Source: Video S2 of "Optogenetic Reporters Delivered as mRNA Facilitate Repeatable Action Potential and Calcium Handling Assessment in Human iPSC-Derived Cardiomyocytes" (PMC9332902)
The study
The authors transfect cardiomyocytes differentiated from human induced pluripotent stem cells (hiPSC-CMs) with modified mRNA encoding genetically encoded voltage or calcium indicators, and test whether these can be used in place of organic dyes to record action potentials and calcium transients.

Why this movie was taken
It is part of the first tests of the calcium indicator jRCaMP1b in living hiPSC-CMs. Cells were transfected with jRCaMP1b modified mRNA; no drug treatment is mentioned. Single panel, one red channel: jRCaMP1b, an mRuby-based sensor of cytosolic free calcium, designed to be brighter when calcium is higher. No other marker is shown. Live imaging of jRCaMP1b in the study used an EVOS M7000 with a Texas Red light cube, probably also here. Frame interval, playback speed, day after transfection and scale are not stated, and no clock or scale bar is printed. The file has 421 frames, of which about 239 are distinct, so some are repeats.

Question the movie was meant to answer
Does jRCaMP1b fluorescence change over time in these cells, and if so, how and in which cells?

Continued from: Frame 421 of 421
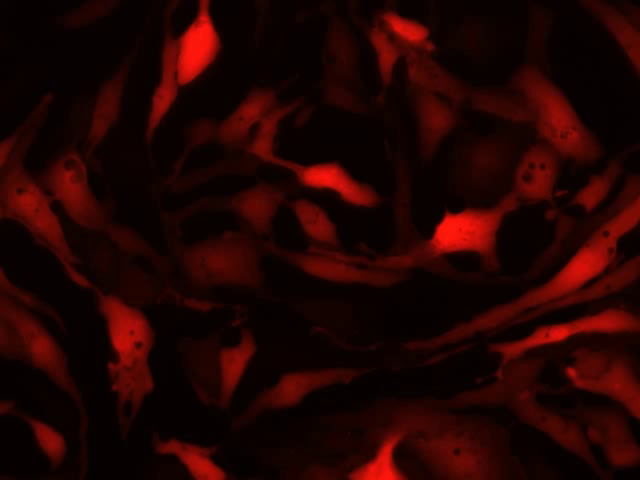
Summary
In beating cardiomyocytes, an action potential opens L-type channels, ryanodine receptors add stored calcium, and SERCA and the sodium-calcium exchanger clear it. Here the cells have translated the mRNA widely, and jRCaMP1b reports two large, shared calcium transients. No clock is shown, so I give times as frames. The cells rest until frame 50, rise in steps from frame 51 and peak around frames 77 to 83, with the field's displayed signal nearly 1.6 times its starting level. They fall to half the rise by roughly frame 120 and to about a tenth by frame 212, and are back within a few percent of rest before frame 313. The second rise starts around frames 313 to 317, about 265 frames after the first, and peaks around frames 343 to 349 almost as high. About 28% of it remains at frame 421. Short flat stretches during the rises are repeated pictures, not pauses in calcium. No contraction is visible.

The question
The movie answers it. jRCaMP1b fluorescence changes twice, quickly up and more slowly down, in essentially every cell with measurable sensor. Most regions rise between about 1.3-fold and 2.3-fold, dim cells most. The brightest, angular cell gains only about 15%, partly because it reaches the display limit, but other bright cells gain 35 to 50%. Bleaching is negligible, since signal returns to its starting level. A lamp change is excluded by equally bright cells that differ in size and speed of response, and added background by the dark gaps. Focus is an unlikely cause, because small dark spots and bright cell edges keep similar contrast. Calcium is therefore by far the best explanation. In the companion voltage-sensor movie, other cells show repeated sensor dips, which supports spontaneous beating in this system; two events here do not prove a regular rhythm.

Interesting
First, separated cells rise together within about two camera pictures, with no direction across the field. Gap junctions probably couple them, perhaps through cells without sensor. I am sure of the synchrony at this sampling, less of its cause. Faster imaging with a gap-junction blocker would test it.

Second, recovery differs reproducibly: dim cells fall to half in about 30 frames after the peak, while some bright ones take around 100. Sensor-rich cells may buffer calcium, but cells of the same brightness also differ, so pump activity or cell type may matter. I am confident of the pattern, not the cause. Graded mRNA doses with a low-affinity dye would separate these.

Third, outlines and small sensor-free spots stay in place through both transients. Contraction may be weak in immature or firmly attached cells, or too small to see. Fast phase-contrast imaging, with and without blebbistatin, would test this. The spots themselves could be vacuoles, or nucleoli if sensor enters the nucleus; published jRCaMP1b carries a nuclear export signal (PMC4846379), which favours vacuoles if this construct does too. DNA and lysosomal dyes would decide.

